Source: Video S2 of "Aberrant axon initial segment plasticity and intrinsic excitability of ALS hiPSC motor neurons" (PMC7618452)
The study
The authors make motor neurons from human induced pluripotent stem cells carrying ALS-linked mutations, examine the axon initial segment and electrical excitability, and build motor units in vitro by co-culturing the neurons with muscle in compartmentalised microdevices.

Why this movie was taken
To compare muscle movement without evoked stimulation in co-cultures whose motor neurons carry TDP-43 G298S or are the gene-corrected isogenic control (iso-TDP-43). Spheroids of motor neurons and mouse stem cell-derived astrocytes are loaded in the two outer compartments; wild-type human iPSC-derived myoblasts are plated in the central one. Green marks are velocity vectors from particle image velocimetry, not fluorescence; the underlying image is greyscale. The first usable frame is labelled "Spontaneous: iso-TDP-43", the last "Spontaneous: TDP-43"; the conditions appear to be shown one after the other. No clock or scale bar is visible in these frames. Unsure: the text cites Video S2 for light-evoked contractions and Video S1 for spontaneous ones, so the numbering may be swapped; the frame labels are followed here.

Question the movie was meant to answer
Does the genotype of the motor neurons affect spontaneous myofiber movement, in how often it occurs and how fast it is?

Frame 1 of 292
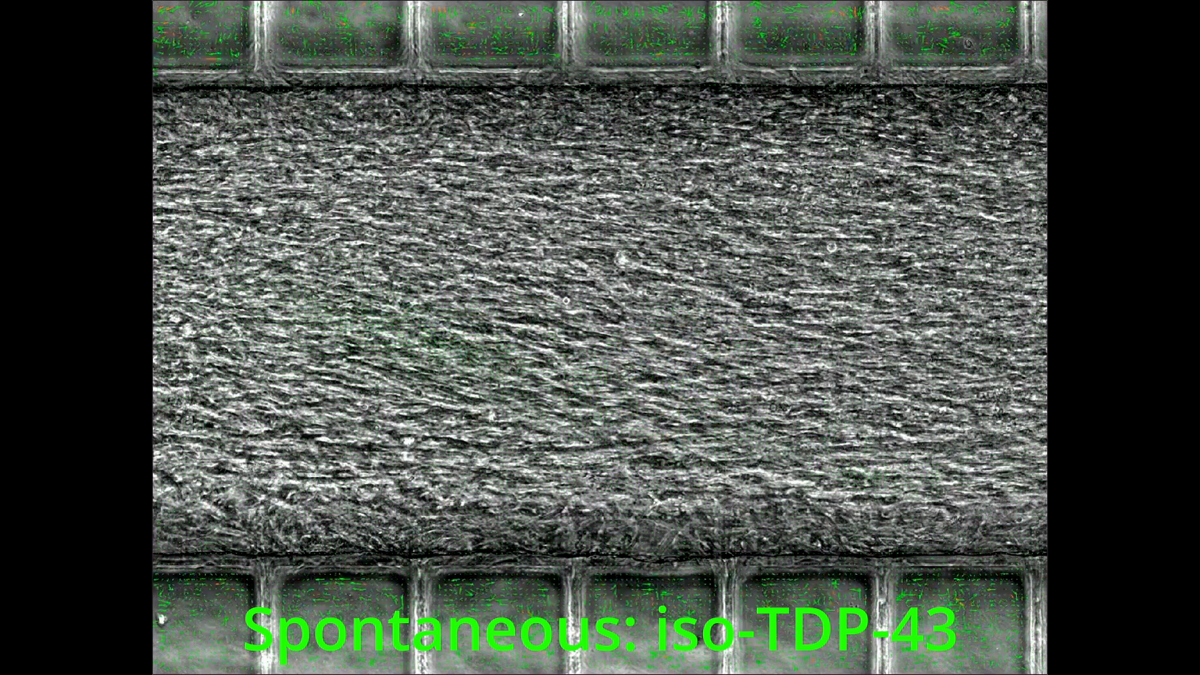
Human myofibers fill the central compartment as a dense sheet, mostly parallel to its long walls, as expected when myoblasts align and fuse under confinement. Next to the lower wall the cells are more tangled, possibly a mix of unfused cells and incoming axons, which phase-type contrast cannot separate. The motor neuron and astrocyte spheroids lie out of view, and their axons should reach the muscle through the narrow microchannels on both sides, where fibrous material is visible.

In a working motor unit, a spike starts at the axon initial segment and travels to the neuromuscular junction. There, acetylcholine depolarises the fiber, calcium leaves the sarcoplasmic reticulum, and sarcomeres shorten. With no evoked stimulus, movement reflects spontaneous motor neuron firing plus any contraction the muscle generates itself. Because the muscle is wild type, a difference between conditions would point to the neurons or their connections.

This is the gene-corrected control. The sheet looks intact and nearly quiet, with only a faint patch of velocity vectors along obliquely running fibers left of centre, perhaps a small contraction starting or ending. One frame cannot settle that. The denser vectors between the microchannels lie over featureless device material and are probably tracking noise.

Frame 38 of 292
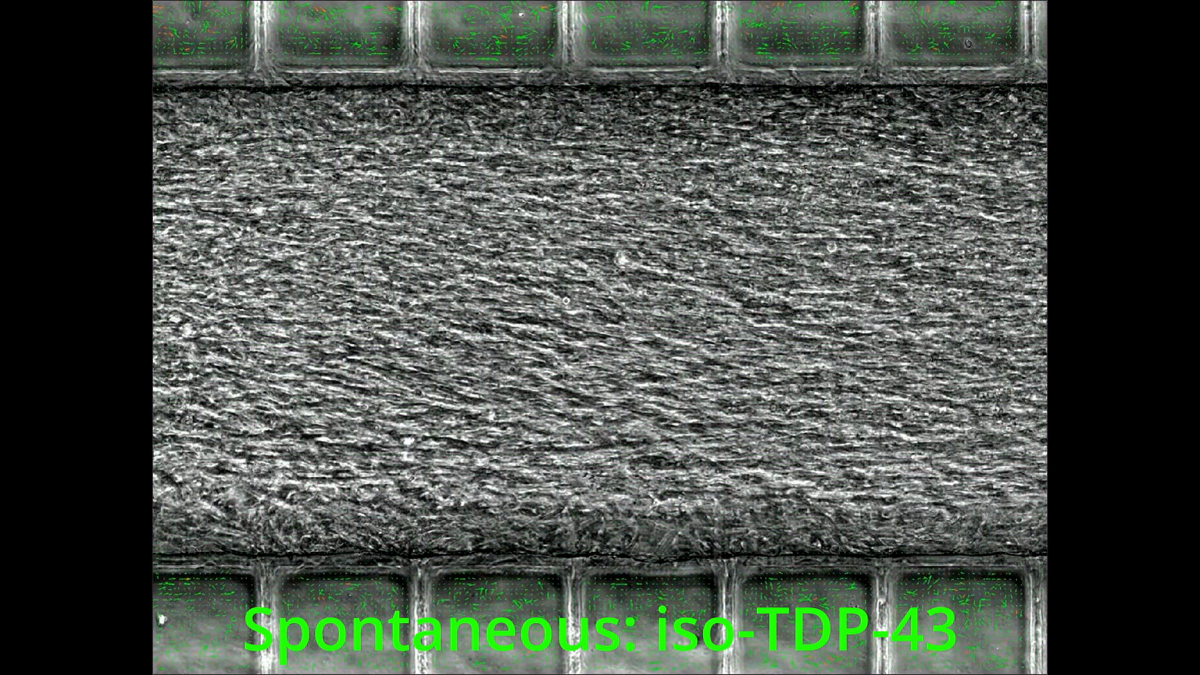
The control muscle finishes a small, local contraction and relaxes. At the start the oblique fibers left of centre are already drawn slightly toward the middle, and they shorten a little further until about frame 6. A second patch near the lower wall further right, faint at first, strengthens until about frame 10, shortly before it fades. From about frame 7 the fibers glide back to their resting place, and by about frame 17 the vectors over them are gone; the sheet then stays still to the end of the interval.

The inward shift followed by return shows fibers shortening and relaxing, as expected when calcium is pumped back into the sarcoplasmic reticulum, rather than creeping or detaching. This confirms the earlier suspicion of a contraction, whose onset lies before the first frame. Only part of the sheet was involved, as expected if a few motor neurons fired or a few fibers depolarised on their own; the movie cannot separate these. The two patches could share a motor neuron, be mechanically coupled or simply coincide.

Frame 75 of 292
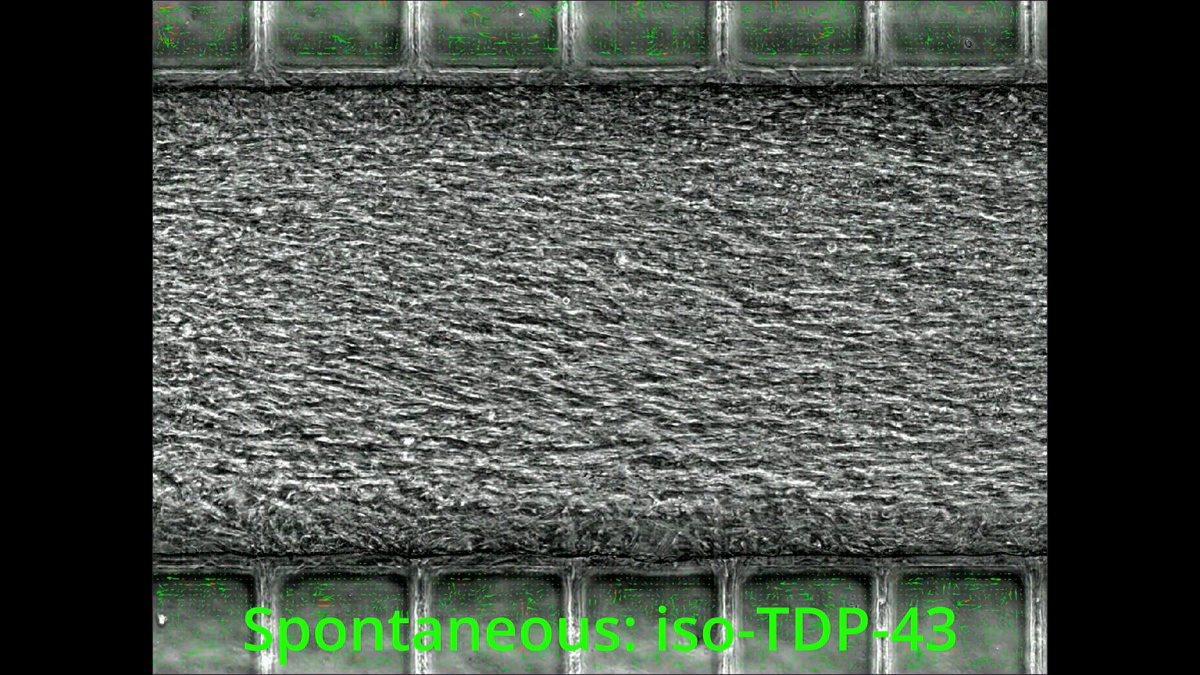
A few control fibers near the right end, in the upper half of the sheet, twitch briefly in a sheet otherwise at rest. Velocity vectors appear along them at frame 58, are still clear at frame 59 and have nearly gone by frame 60. Faint traces remain at about frames 61 to 65, as they would while the fibers ease back. The distance moved is barely measurable, far less than in the oblique fibers at the start. Those oblique fibers show no renewed activity, and the noise vectors over the device material persist as before.

This fits one motor neuron briefly recruiting the few fibers it contacts, or a short depolarisation of those fibers themselves. The rest of the muscle gives no sign of input, but silent neurons, immature or few neuromuscular junctions, and fibers that contract too weakly to track would look the same. The lack of slow drift also suggests the sheet remains well anchored.

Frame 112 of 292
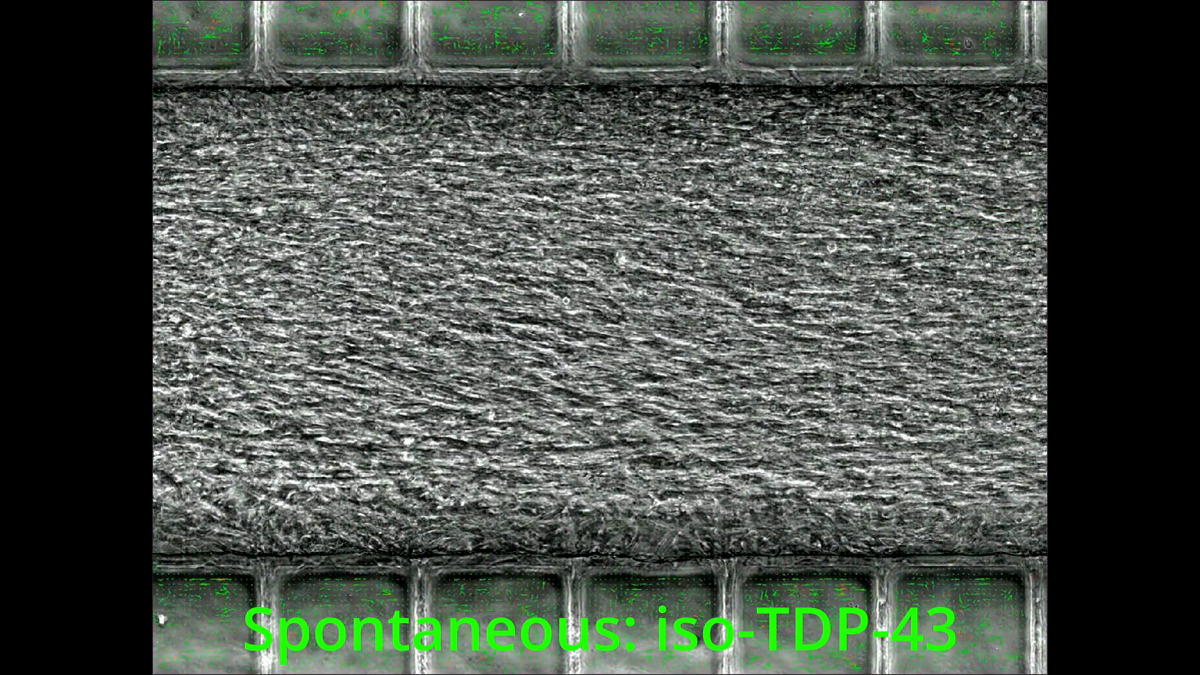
After a long quiet stretch, the same few control fibers near the right end of the upper sheet twitch again. Vectors appear along them at frame 101 and are strongest at frame 102. They weaken at frames 103 to 106, brighten once more at frame 107 and fade over the next few frames. The second, weaker pulse is probably the fibers returning after a short hold, although a separate small twitch would look similar. The oblique fibers that moved first stay at rest and the rest of the sheet holds its position.

These fibers also twitched at frame 58, so they have now been active twice, about 43 frames apart. Repeated activity in one small group would fit a motor neuron firing now and then onto the fibers it contacts, or fibers that are themselves prone to spontaneous depolarisation; the movie cannot tell these apart. Either way, the movement does not visibly spread. That is expected if these fibers are electrically separate, as mature skeletal fibers are, and each needs its own input. So far, spontaneous movement in the control is sparse, weak and local.

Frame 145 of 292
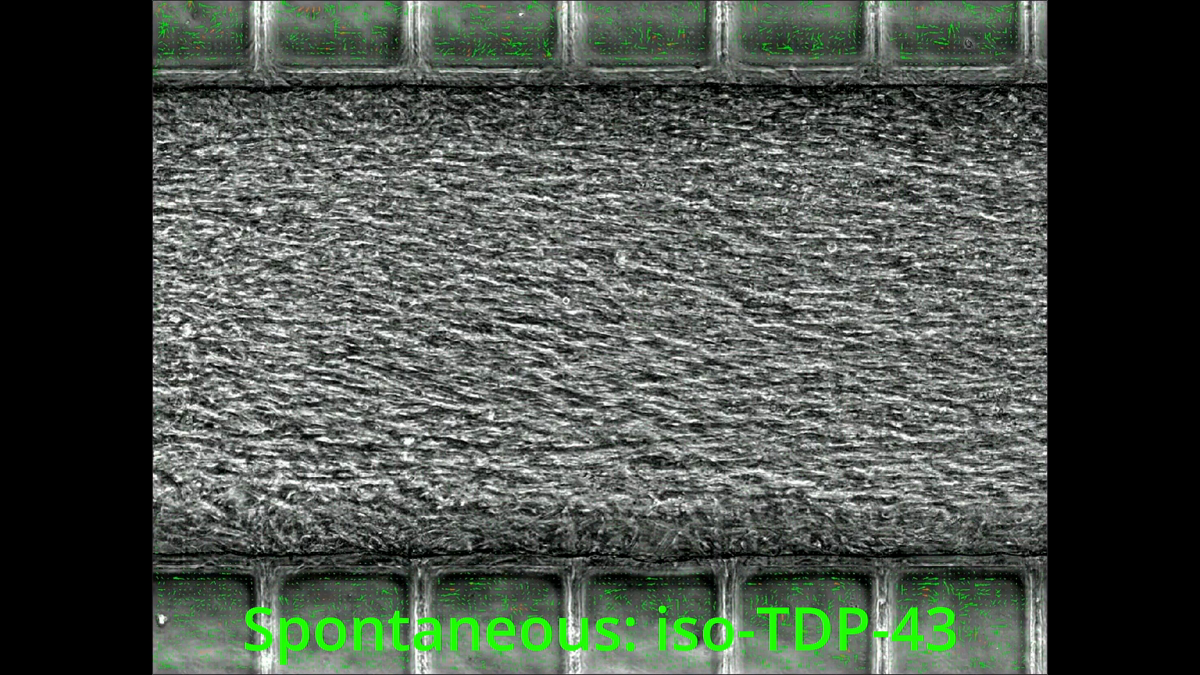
The control muscle settles back to rest. The last traces of the twitch in the upper right fibers fade soon after frame 112, and no group of fibers, including the oblique ones that moved first, shows a coherent patch of vectors through frame 145. Fibers, rounded cells and the tangled band by the lower wall all keep their positions. The only lively vectors are still those over the device material, which reshuffle from frame to frame as noise would.

The twitching fibers therefore relaxed without a third visible twitch, although this quiet stretch is about as long as the gap between their first two. That argues against sustained rapid firing but cannot exclude a slow rhythm. At about the movie's midpoint, the control's spontaneous activity amounts to one local contraction already under way at the start and two small twitches of a single fiber group, separated by long quiet periods. This stillness alone does not show whether the neurons are silent or are firing without moving the muscle enough to track.

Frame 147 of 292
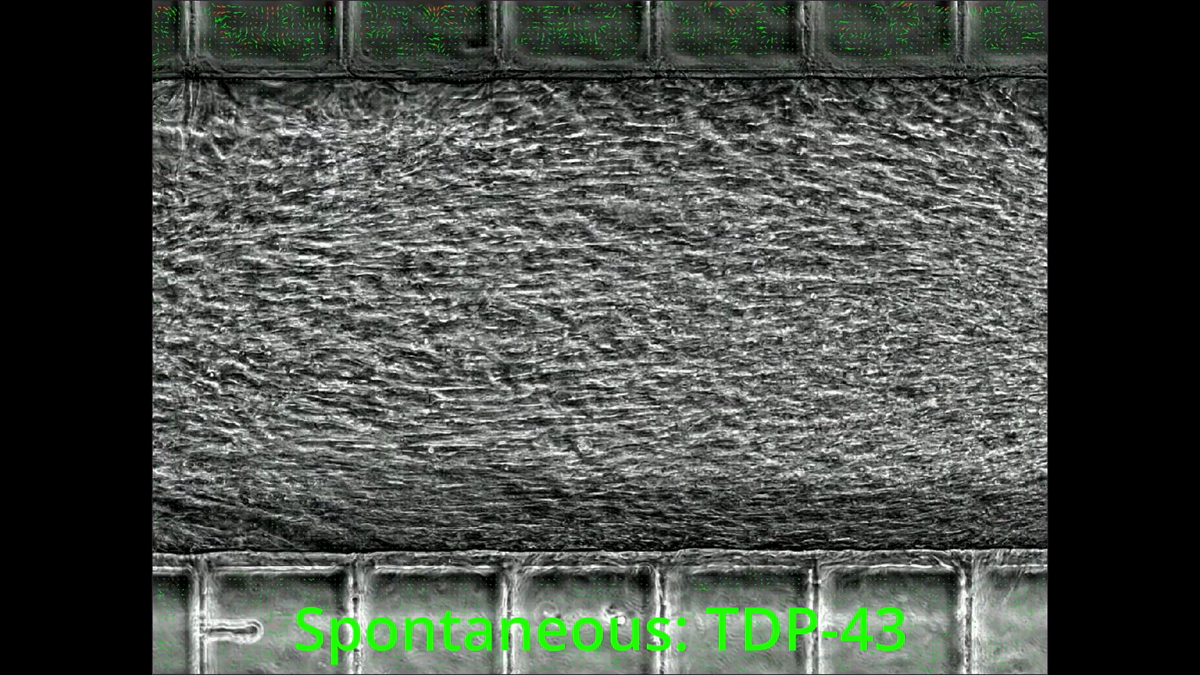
The movie now moves to a different co-culture, in which the motor neurons carry TDP-43 G298S, so the changed layout is not something the control muscle did. These wild-type myofibers also form a dense, intact sheet aligned mostly along the compartment, which suggests that the myoblasts fused and anchored comparably. Here the less orderly cells lie by the upper wall, especially at its left end, while fibers by the lower wall run parallel to it.

The sheet appears to be at rest, since no group of fibers carries a coherent patch of vectors and the visible ones again lie over device material. One quiet frame says nothing about contraction rate. Mutant TDP-43 could alter spontaneous firing through the axon initial segment, or weaken axons and junctions; ALS motor neurons have been reported as both hyper- and hypoexcitable in other work. More frequent or faster twitches than the control's sparse, local ones would favour greater drive, though muscle can differ between devices too.

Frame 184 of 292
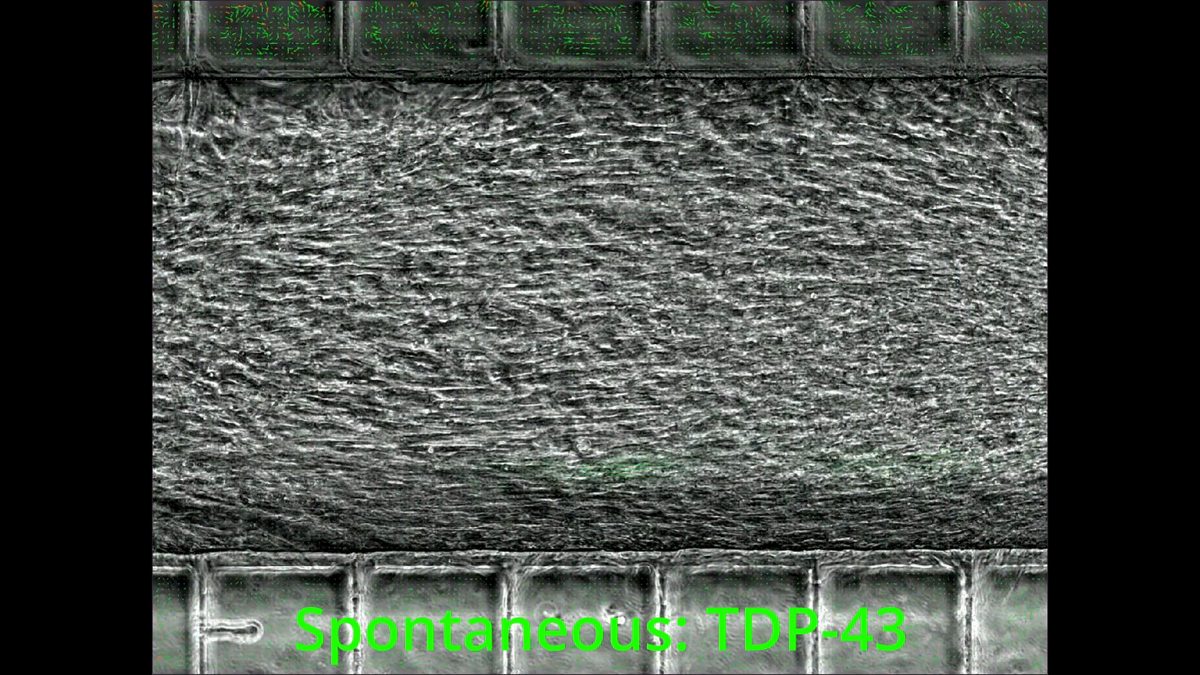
The muscle with mutant motor neurons makes its first twitch at the end of this interval, after resting through frame 181. At frame 182 vectors abruptly appear along fibers just above the dense band that follows the lower wall, in a patch near the middle and a broader, stronger one toward the right end. By frames 183 and 184 only weak traces remain. Very faint, scattered vectors around frames 175 to 178 are probably a slight shift of the whole image, because the chamber walls shift with the tissue.

During this pause the middle fibers lie slightly to the right of their resting place and the right-hand fibers slightly to the left. The two patches are therefore the two sides of one shortening region drawing in toward the quieter gap between them, either a single bundle or neighbouring fibers activated together. The pause would be the moment of greatest shortening. Motor neuron input or self-generated muscle activity could start it. The twitch is faster than anything the control showed, but the fibers move no further than in the control's first contraction.

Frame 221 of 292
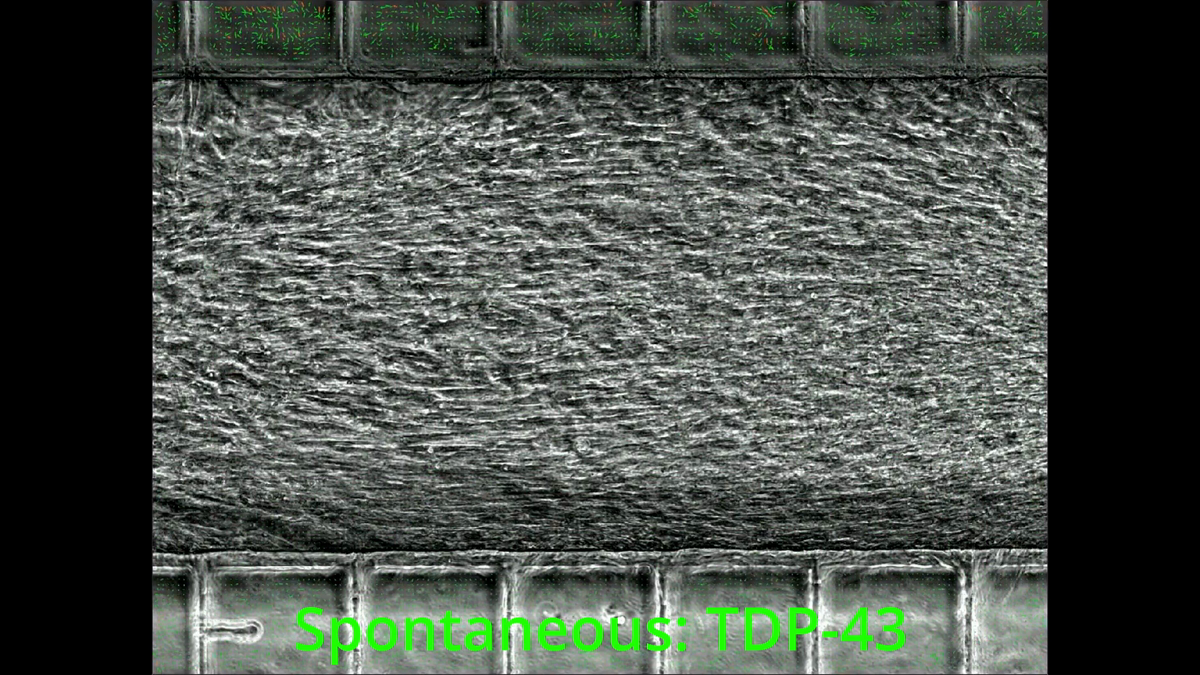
The muscle with mutant motor neurons relaxes and then twitches again, in more places. At frames 185 and 186 vectors strengthen once more along the right-hand patch and the fibers move back toward rest, so this second pulse is the return stroke; it has nearly gone by frame 190. Around frames 193 to 197 a very faint patch in the right half, higher in the sheet, may be a minor twitch.

At frame 201 fibers in the dense band by the lower wall, right of the middle, begin to move with others running toward the right end. They ease by frames 204 and 205, then move again at frames 206 to 208, probably as they return. At frames 207 and 208 two further patches appear among fibers at the upper right, far enough away to suggest a separate fiber group. Nearly all movement stops by frame 209, and the sheet is still by frame 212.

This second twitch is no faster than the first, but it involves a new group. A repeat in the lower fibers fits recurrent input from one or a few motor neurons, though self-excitable fibers would also repeat. Two episodes about 20 frames apart, against gaps of more than 40 in the control, hint at greater drive, but this is one short recording from one device.

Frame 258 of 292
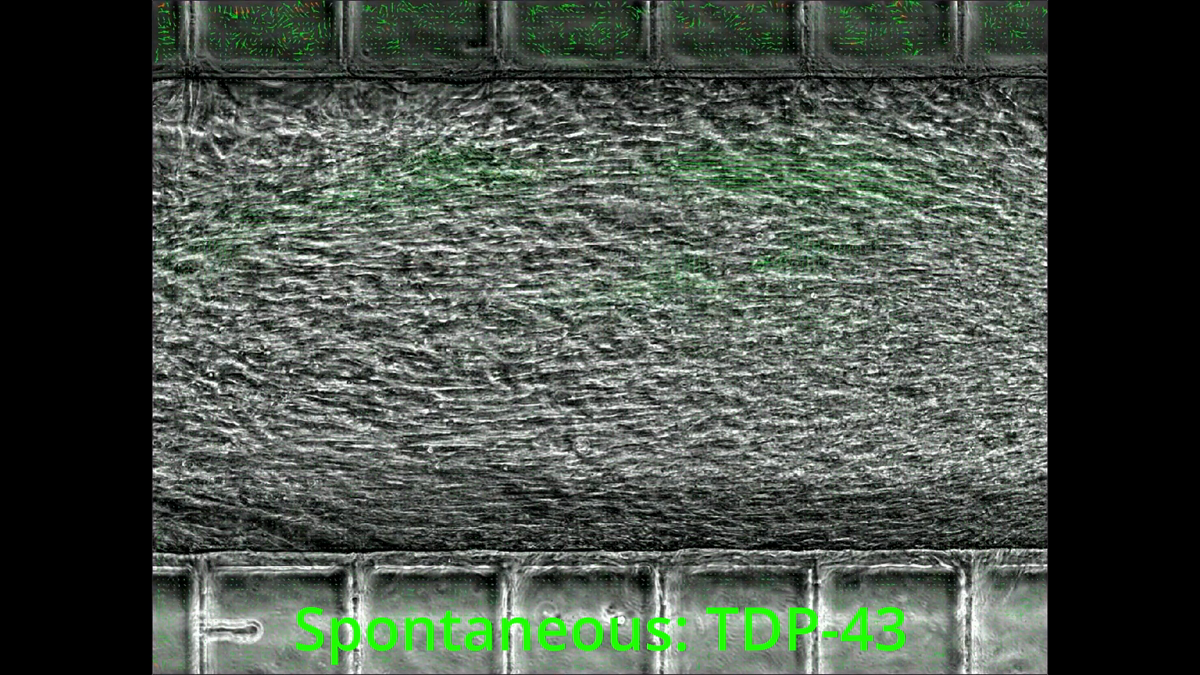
The muscle with mutant motor neurons rests through frame 245 and then makes two contractions in quick succession, in different fibers. At frames 246 and 247 dense vectors run along an oblique band through the middle of the sheet, well away from the lower-wall fibers that twitched earlier. By the lull at frame 248 the fibers on both sides have moved in toward a quieter point, and at frames 249 to 252 they move back, so this is one contraction and its relaxation.

At frame 254 an arc of fibers nearer the upper wall contracts more widely still, in two long patches. By frame 257 its two sides have drawn in toward the top of the arc and almost stopped. At frame 258 weaker vectors return along the arc, as the fibers start to move back, with faint movement in the central band.

The central fibers had nearly settled before the arc moved, so passive pull is a poor explanation. More likely separate fiber groups are activated in succession, by different motor neurons firing close together or by independent fiber excitability. Each group moves about as far as the control's first contraction but faster and over more of the sheet, which strengthens the hint of greater drive with TDP-43 G298S, though muscle differences between devices could contribute.

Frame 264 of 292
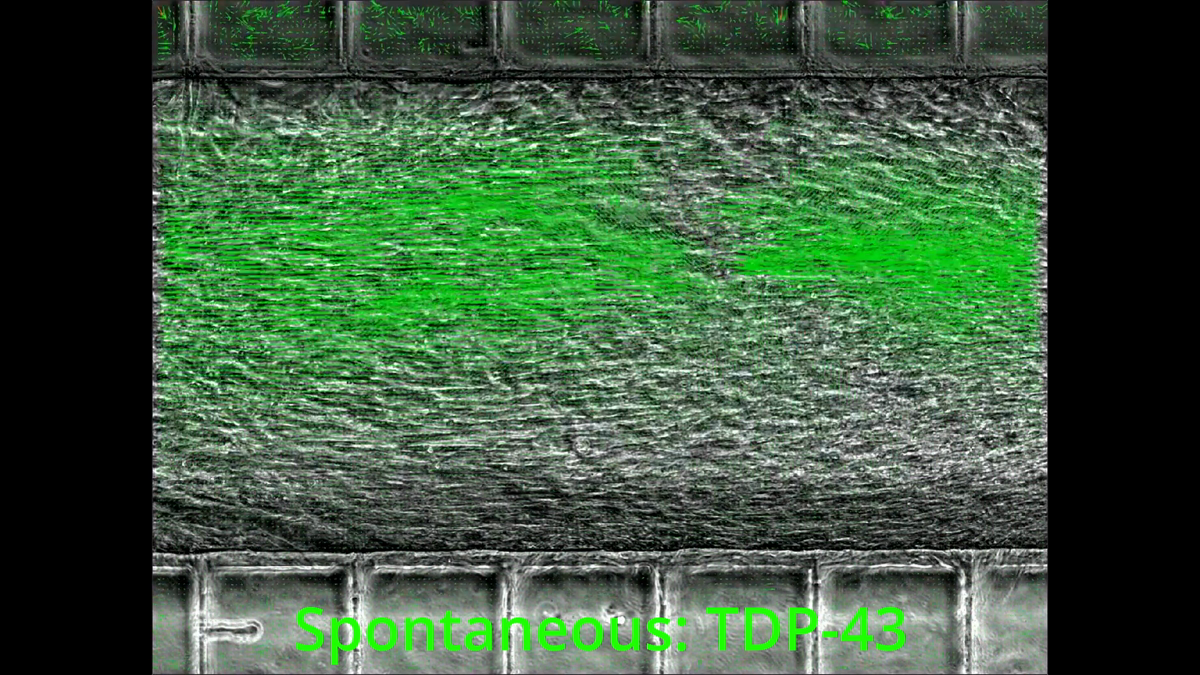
The muscle with mutant motor neurons begins a far larger contraction before the upper arc has fully relaxed. The arc keeps easing back through frame 260. At frame 261 the central oblique band and the upper arc, which had contracted separately before, move strongly together. Their vectors ease slightly on the left and spread toward the right end by frame 263, then surge through most of the upper and middle sheet by frame 264, while the fibers along the lower wall stay nearly still.

Fibers on the two sides move inward, toward the quieter point right of centre, so the surge is shortening rather than recoil. The quieter point is where the two sides meet and their pulls balance.

Motor neuron volleys reaching both groups at once, or spikes arriving before the earlier contraction had faded, could recruit this many fibers, though anchored neighbours are probably also dragged passively. The sequence is larger and faster than anything in the control, further supporting greater drive, but self-excitable muscle remains possible.

